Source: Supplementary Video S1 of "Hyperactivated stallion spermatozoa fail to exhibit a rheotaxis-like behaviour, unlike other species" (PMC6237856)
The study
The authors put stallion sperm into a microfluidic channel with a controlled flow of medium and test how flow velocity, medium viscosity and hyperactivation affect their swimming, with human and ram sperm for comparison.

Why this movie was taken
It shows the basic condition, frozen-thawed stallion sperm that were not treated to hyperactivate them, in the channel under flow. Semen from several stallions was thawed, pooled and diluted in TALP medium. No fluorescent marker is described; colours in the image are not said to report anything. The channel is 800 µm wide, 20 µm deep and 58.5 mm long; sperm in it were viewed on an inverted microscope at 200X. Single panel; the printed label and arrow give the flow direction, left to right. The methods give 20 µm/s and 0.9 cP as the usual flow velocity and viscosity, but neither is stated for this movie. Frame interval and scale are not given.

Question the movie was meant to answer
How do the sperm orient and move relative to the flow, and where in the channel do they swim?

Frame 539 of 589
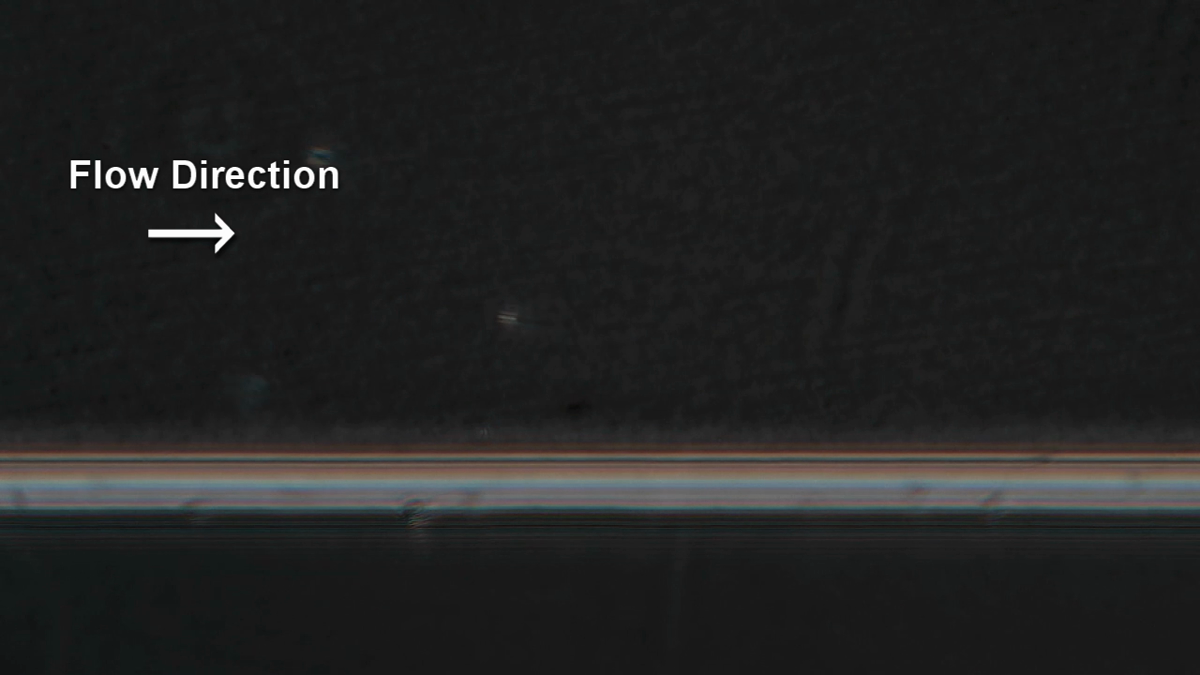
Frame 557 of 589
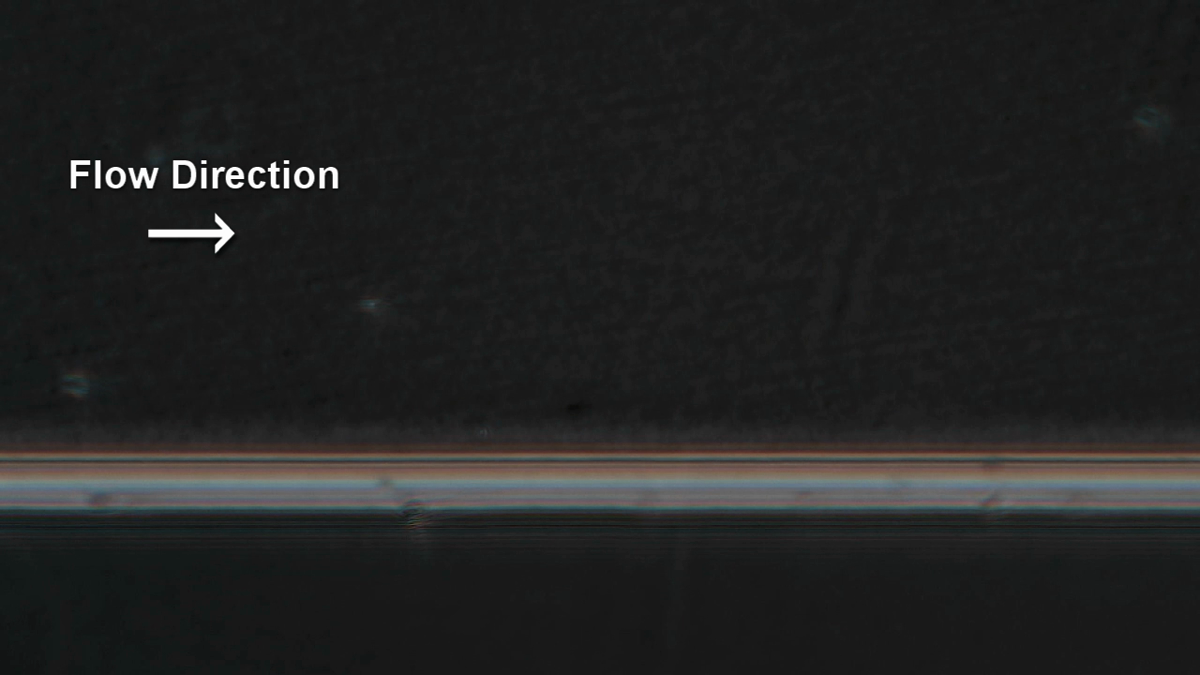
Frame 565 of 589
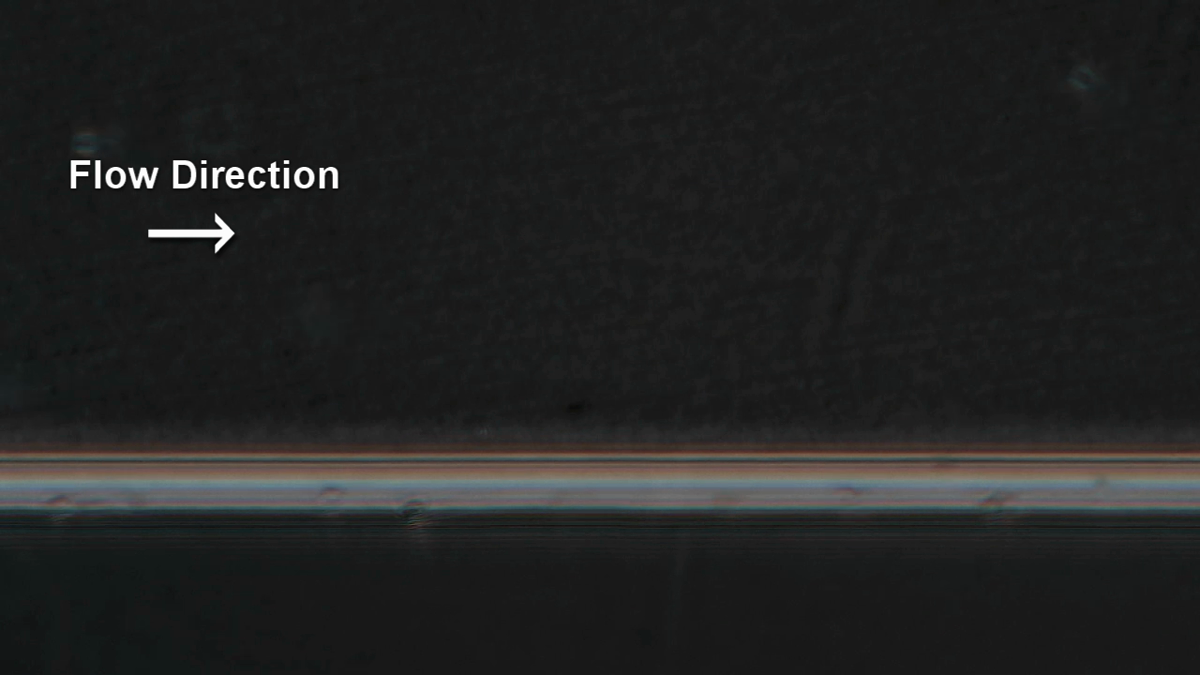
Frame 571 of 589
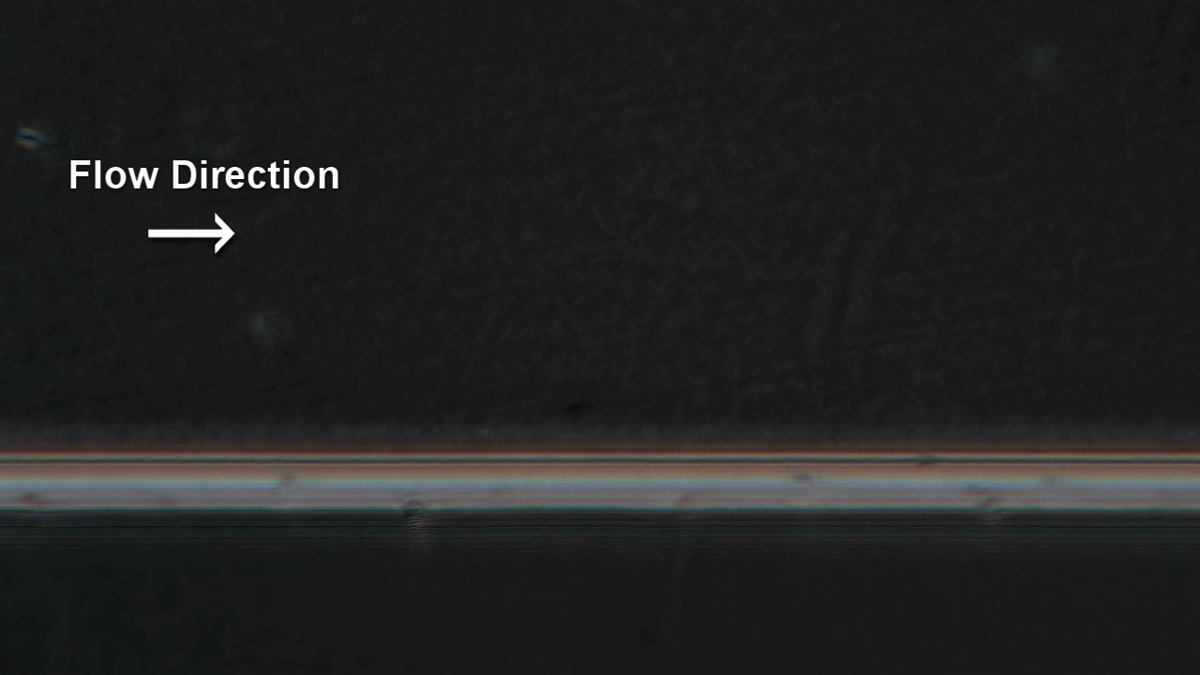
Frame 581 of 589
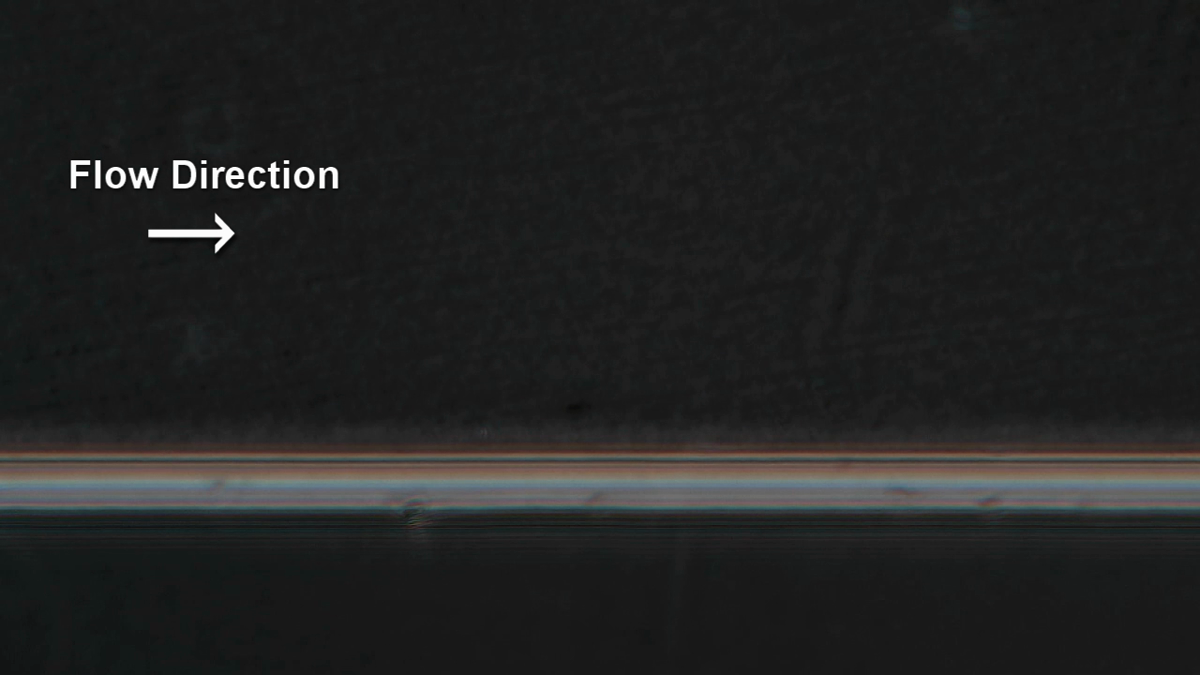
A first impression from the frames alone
A lone sperm travels downstream along the wall through the upstream traffic, about as fast as the others swim upstream, and is not turned. Seen: one mark with a slant opposite to its neighbours enters from the upstream end and moves with the flow for over 50 frames. It crosses several upstream swimmers and covers ground nearly as fast as they do the other way. Established: shear near a surface tends to swing a sperm's tail downstream, so a wall sperm facing downstream should be unstable. A downstream swimmer should also move at swimming speed plus flow, and an upstream one at swimming speed minus flow. Inference: similar ground speeds mean either that flow in this part of the wall region is very weak compared with swimming, or that this cell is a weaker swimmer. If flow is weak there, the wall or corner may guide sperm along its length in either direction while giving little turning cue. The dominance of upstream cells would then reflect the direction in which they entered, with turning happening elsewhere. Only one cell is followed, and its head and tail are not resolved.

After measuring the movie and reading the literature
One wall mark moves downstream, past upstream sperm
One sperm-like mark in one movie moves with the flow along the channel wall past upstream swimmers, turning to lie along the wall as it speeds up, but whether it is swimming was not seen and it is followed too briefly to show that it resists being turned.

What could not be tested comes first: head and tail, beating, and flow at the mark's own position. Everything about its motility is inference from one mark in one movie.

The mark is real. A single line runs downstream through a crowd of upstream lines in the wall band from frame 533. A whole-movie search ranks it first, and the mirrored search recovers the upstream swimmers. None of three other flow movies shows the like in its wall band.

The description needs trimming. Speed is not constant: about 3 px/frame at first, then 4.5, then 6.3, mean about 5, against an upstream median of 7. The last frames are unreliable. 'Not turned' covers about 50 frames. Human sperm take 5-10 s to turn after flow reversal; if the file plays near real time at about 30 frames/s, an assumption, we see under 2 s.

Is it swimming? Two measurements say it may not be. Its mean speed equals that of a speck drifting in the open channel of the same movie, 4.9 px/frame, and its darkness is steady. Three say it may be. Its long axis swings from near upright to lying along the wall with the lower end ahead, at all three thresholds, against the way shear should tip a passive rod. It doubles its speed meanwhile without moving toward the open channel. And in S6 and S8 drift is slower beside the wall than away from it, so drift alone should carry it slower than the speck. Those drift values come from overlapping windows and treated sperm, and depth is unknown everywhere. I favour a weak, obstructed or still-aligning sperm pointing downstream, at about 60%, over passive drift at 25%.

For the first reader's inference: flow near the wall probably is weaker than in the open channel, and a weaker swimmer is a fair reading. The larger idea, that the wall guides sperm either way with no turning cue, is untested. One clear downstream swimmer in S7 covers 11.1 px/frame where a speck drifts at 4.0; this mark does not show that expected excess.

The paper plots wall against centre and counts of progressing sperm, never direction at the wall, and mentions downstream transport only for hyperactivated sperm. Its samples needed only more than 30% motility, so feeble or carried cells are expected. Two-way wall travel without flow and advection by strong flow are published. This is an ordinary exception.

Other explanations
1) Passive drift of a dead or non-beating sperm or debris: about 25%. For: mean speed equals the speck's 4.9 px/frame; steady darkness, CV 0.07-0.08 against 0.16-0.6 for most upstream tracks, though several of those include tracking failures; passive drift in the band occurs in S6. Against: doubling of speed, rotation sense, slower near-wall drift in S6 and S8. A change of depth could still produce the speed rise.
2) The first reader's main idea, a normal swimmer guided along the wall in either direction because local flow is too weak to turn it: about 12%. For: near-wall drift is weaker than in the open channel in S6 and S8; late speed (6.3, perhaps more) is near the upstream median. Against: mean is slower than upstream cells, where swimming plus flow predicts faster; in S7 the downstream swimmer covers 11.1 px/frame in a 4.0 px/frame drift; open-channel flow here is about 0.7 of upstream wall speed, so flow overall is not weak; too short to see turning.
3) Pushed or carried by passing upstream cells: about 3%. Speed changes around encounters, but overlaps spoil tracking there.
Stage drift or repeated frames: excluded as causes, since fixed marks stay vertical in the kymographs and near-duplicates about every 33 frames do not create motion.

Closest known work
Nearest: PMC7299960 (opened, passages read): human sperm in rectangular microchannels without flow travel both ways along corners and side walls and scatter on contact. Same: two-way wall travel. Differs: no flow, human, many cells.
PMC4031982 (opened, passages read): human and bull sperm; advected downstream if shear is too large; human sperm turn in 5-10 s after flow reversal at low viscosity. Same: temporarily downstream-facing cells are expected. Differs: imposed reversal.
PMC4876399 (opened, passages read): bull sperm concentrate in corners; no flow.
PMC11636841 (opened, passages read): cryopreserved bull sperm, positive rheotaxis scored as a percentage.
PMC6237856 (source, opened): treated sperm swept downstream.
Search results only: PMC4804285, PMC8387022.
Left as new: only one instance in stallion sperm under flow at a side wall.

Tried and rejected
First kymograph cut the wrong rows (510-585); redone. Automatic tracking through the three crossings swapped cells, so only clean segments give speeds. The fit after frame 577 is ambiguous. The speck is lost after frame 62. An earlier version of this report favoured drift-level speed more strongly; measuring drift by wall distance in S6 and S8 weakened that, because near-wall drift is slower. That test found no qualifying downstream lines in S7's wall strips and none of 0.8 or above in S6's band, where the two drifters are seen by eye; its counts are overlapping windows. A cell crossing toward the wall at frames 213-250 also moves downstream, but its heading is unknown, so it was not used as a flow gauge. Some S7 seeds followed wrong cells and were redone. Scale and frame interval are unknown, so no physical speeds.

